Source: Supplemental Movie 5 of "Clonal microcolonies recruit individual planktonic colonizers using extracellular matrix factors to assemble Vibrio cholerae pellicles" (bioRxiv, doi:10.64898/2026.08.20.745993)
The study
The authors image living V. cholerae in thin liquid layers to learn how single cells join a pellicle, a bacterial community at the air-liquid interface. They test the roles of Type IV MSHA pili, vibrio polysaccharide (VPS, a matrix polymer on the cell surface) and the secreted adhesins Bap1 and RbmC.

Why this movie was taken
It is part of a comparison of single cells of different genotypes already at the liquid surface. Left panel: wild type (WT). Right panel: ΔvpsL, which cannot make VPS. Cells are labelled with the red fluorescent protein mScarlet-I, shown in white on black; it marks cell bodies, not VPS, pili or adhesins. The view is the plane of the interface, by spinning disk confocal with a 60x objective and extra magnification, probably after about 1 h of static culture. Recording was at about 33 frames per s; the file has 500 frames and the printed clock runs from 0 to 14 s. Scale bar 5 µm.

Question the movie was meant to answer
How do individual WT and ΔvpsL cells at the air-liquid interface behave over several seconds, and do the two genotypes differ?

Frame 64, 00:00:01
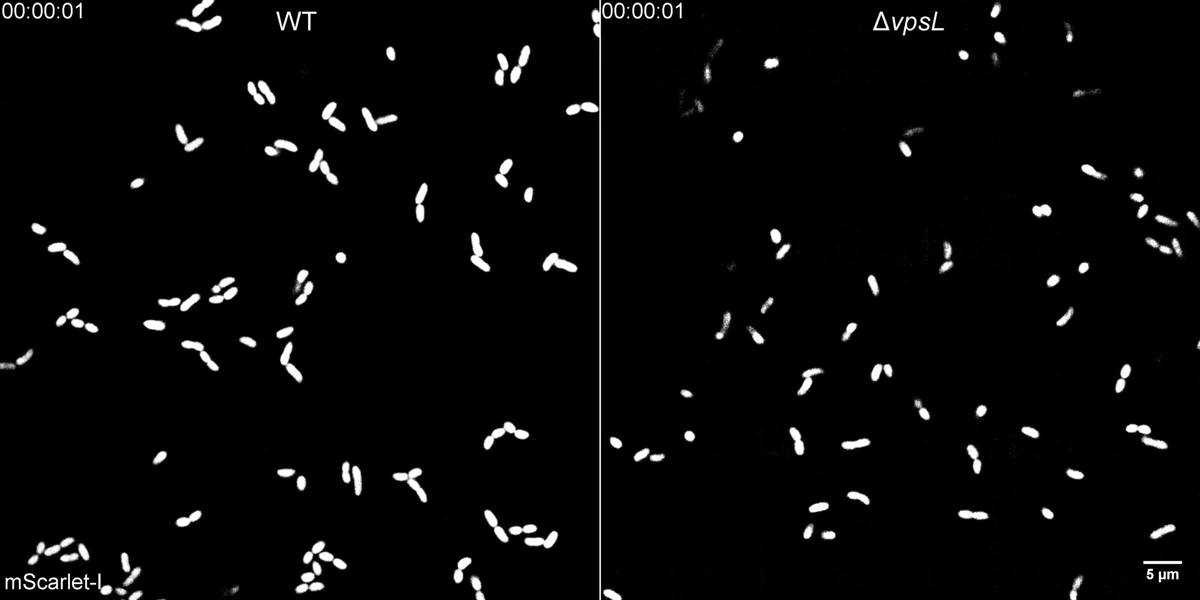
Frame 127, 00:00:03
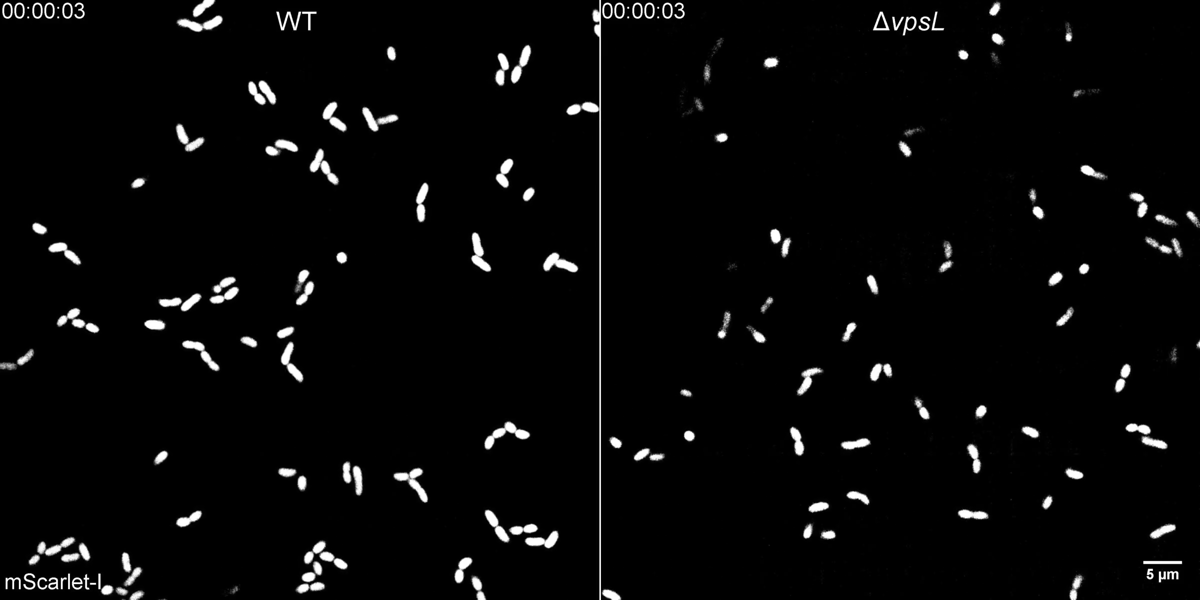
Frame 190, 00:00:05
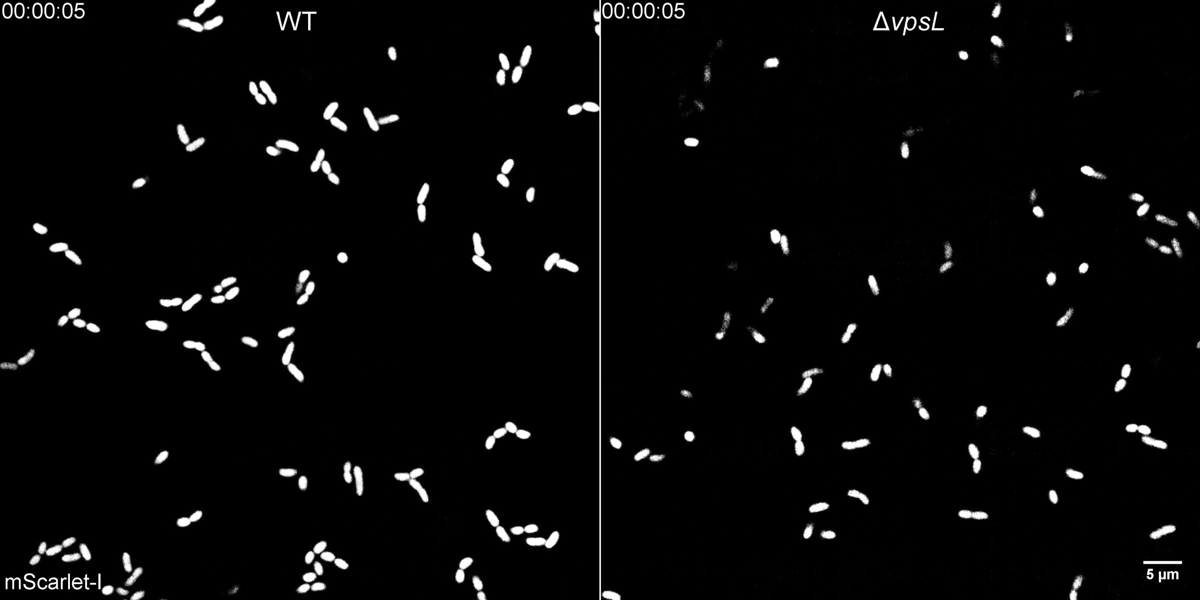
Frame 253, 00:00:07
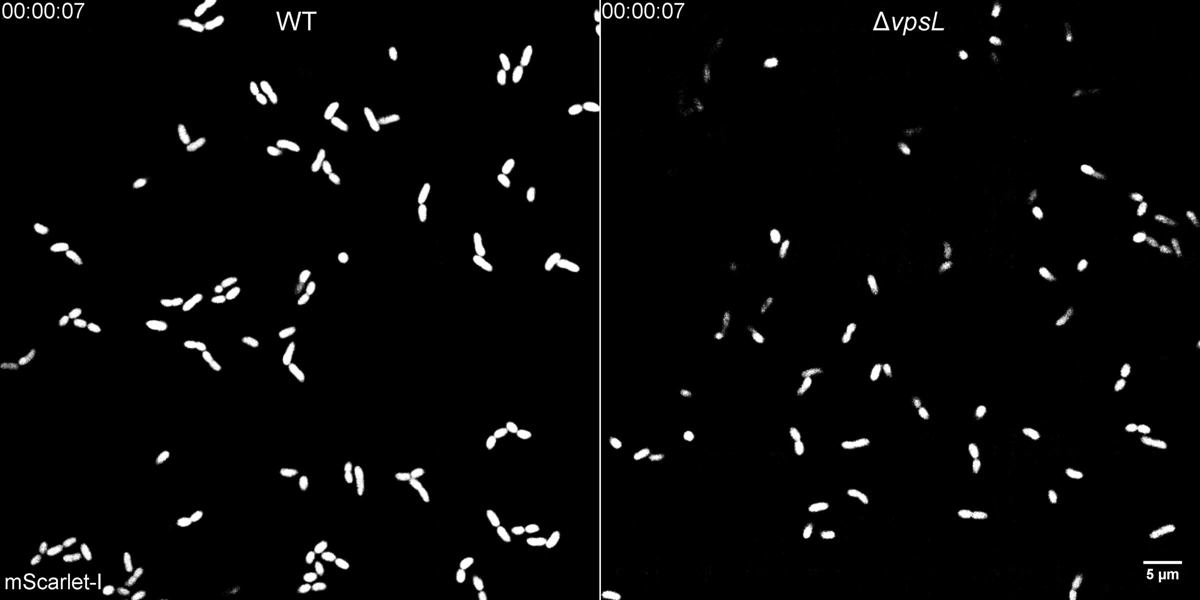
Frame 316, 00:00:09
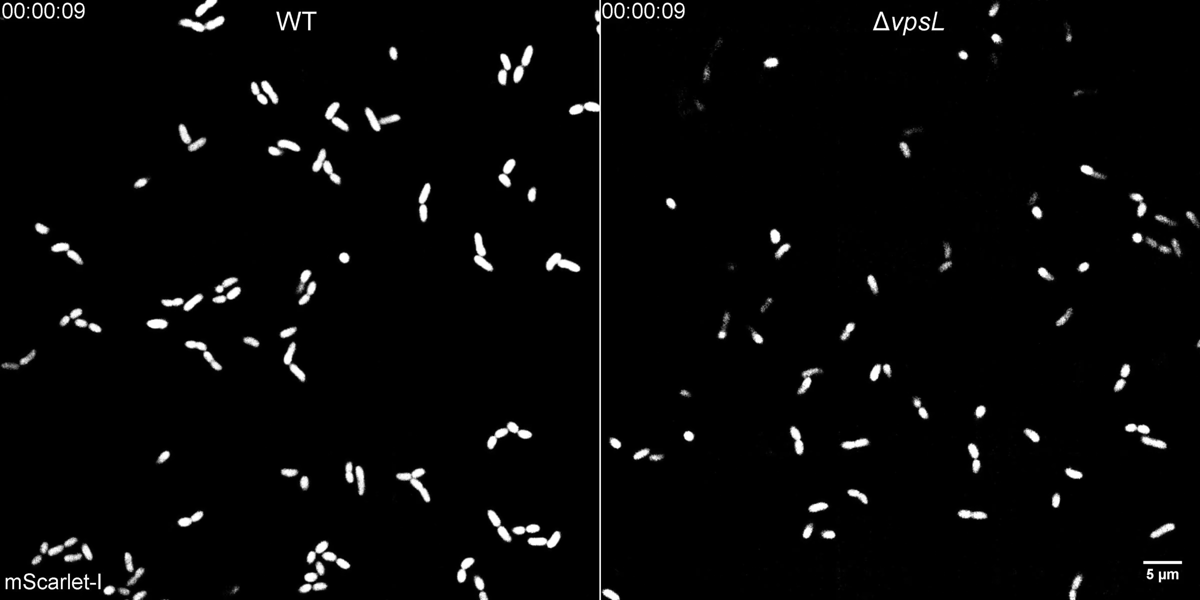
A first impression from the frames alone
The visitor follows one long C-shaped arc over about 10 s and speeds up at the end. The notes treat its slides as separate episodes. Placed together in the sheets, the positions make one smooth turn: outward to the left, then along the field, then back inward. The roughly 1 s dip falls on the same curve, and the arc spans roughly 10-15 µm. Random drift should not keep turning one way. Bacteria swimming near surfaces are known to circle, so weakly powered circling just under the interface is possible. A very long slack tether, or a local flow, would also give an arc. The late rise from about 1 to 8 µm/s, as noted, fits release or renewed flagellar thrust. If correct, this cell is a slow near-surface swimmer that is neither free nor attached.

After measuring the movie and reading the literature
One drifting cholera cell curves, then speeds up
In one movie, one cholera bacterium lacking its surface sugar moved about 2 µm per second along a long bent path just under the liquid surface, then sped off and sank; whether it swam slowly or was carried by a local current cannot be told, and a cell that surfaced close by a moment later, probably the same one, curved the other way.

What the movie cannot settle comes first: beads, a paralysed mutant and depth are missing, and the one usable flow check went against slow swimming. The claim kept is about one cell in one movie.

That ΔvpsL cell appears under the surface near frame 30, wanders left, down and then right, and draws a C about 14 by 11 µm. It covers 14.8 µm net over frames 37-332, beyond the 10.4 µm maximum of simulated diffusion. It dims at frames 232-268 but is detected on its path in 30 of 37 frames, well above empty-patch noise, so both halves belong to one cell. It then becomes round in outline and quickens from about 2 to 7 µm/s on average, with about 25 µm/s in the last frames before it fades. So the C, the dip and the late acceleration are real.

The smooth single turn is not. Curvature changes sign 6-23 times, 53-60% of frames turn the dominant way, and a separate tracker found net turns of only -3 and -55 degrees in the two halves. One-sidedness of the slow part is modest (p 0.009-0.065). After 8 undetected frames a cell surfaces 3.3 µm away and turns clockwise until the end. It is probably the same cell, about 80%; if so, it neither dropped away nor kept turning one way.

What moved it? In the slow phase its body did not point along its path (mismatch 25-53 degrees), unlike 3 of 3 fast swimmers (10-19 degrees). The only other free slow cell went in a similar direction in 4 of 4 windows (3-45 degrees). That favours carriage by a local current plus Brownian motion, though the second cell later stood still while this one moved on. Hindered, pilus-dragged swimming remains possible; 0 of 56 Movie S3 tracks, all without MSHA pili, look like it, a weak control. Steady circling is unlikely: most fast cells turn counter-clockwise (4 of 5 segments here; 27 of 32 turns in S3), but one here doubled back clockwise. The final burst is best explained by flagellar thrust, an inference.

The paper's figure for this experiment, S4, plots ΔvpsL distances only to about 7 µm and its text reports less fixed cells; Figs 2, 4 and S2 do not show this behaviour. The nearest known result is slow V. cholerae roaming near a solid (1.7 µm/s). What is new is one example under air in a cell without VPS. Motor-dead ΔvpsL and ΔvpsL ΔmshA with beads, tracked in depth, would decide.

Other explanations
1. Hindered, weak flagellar motion with intermittent contact (MSHA roaming-like), about 35%. For: net travel beyond diffusion; live burst; dips and returns; ΔvpsL should keep MSHA pili; 0 of 56 S3 tracks (ΔmshA) are like it. Against: no axis alignment; the neighbour's similar direction; S3 is a weak control.
2. Steady hydrodynamic circling, about 8%. For: the C has the screen sense of most fast swimmers: 4 of 5 fast segments in this panel and 27 of 32 S3 turns over 30 deg are counter-clockwise. Against: the fifth fast segment turned +383 deg clockwise and doubled back, so sense is not fixed; noisy curvature; no axis alignment; probable reversal.
3. Slack tether, under 5%: circle fits of 6.6 and 2.3 µm do not share an anchor; the second applies only if the same cell.
4. Two cells: under 5% at the first dip, about 20% at the second.
5. Stage or focus drift, under 2%: panel shift about 1 px in 500 frames; nearby static cells within about 2.5 px.
The late reversal may instead be a motor switch or deflection by an attached pair whose edge was 1.4-2.3 µm away; untested.

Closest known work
Nearest: PMC8282333 (opened), V. cholerae near a solid surface in viscous medium: a roaming example at 1.7 µm/s with pauses and pilus contacts. Same: slow meandering V. cholerae with pauses. Differs: solid surface, viscous medium, WT-type with labelled pili.
PMC5822344 (opened): single E. coli at an air-liquid interface swim arcs joined by cusps, 14% clockwise, mean 12.4 µm/s. Same: arcs of both senses. Differs: species, faster, no dips described in the passages read.
PMC4624765 (opened): roaming and orbiting at glass are lost in ΔmshA. Differs: glass.
PMC5736630 (opened): super-diffusive tracers at bacteria-laden oil interfaces. It supports the rival that passive objects there are carried.
Left as new: only the single example, in a VPS-minus cell under air, with dips. Searches covered openly licensed papers only.

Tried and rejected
Pure diffusion rejected by net displacement. No duplicate frames. Mean offset of attached cells as a flow meter was uninformative (dot product 0.37, null sd 0.58). An apparent third slow cell was a fast swimmer passing an attached one. My first draft treated the second dip as a proven link and flow as weaker; a check corrected both. Most of the 55 tracker hits in a check are wobbling or split attached cells. A check was a code error.

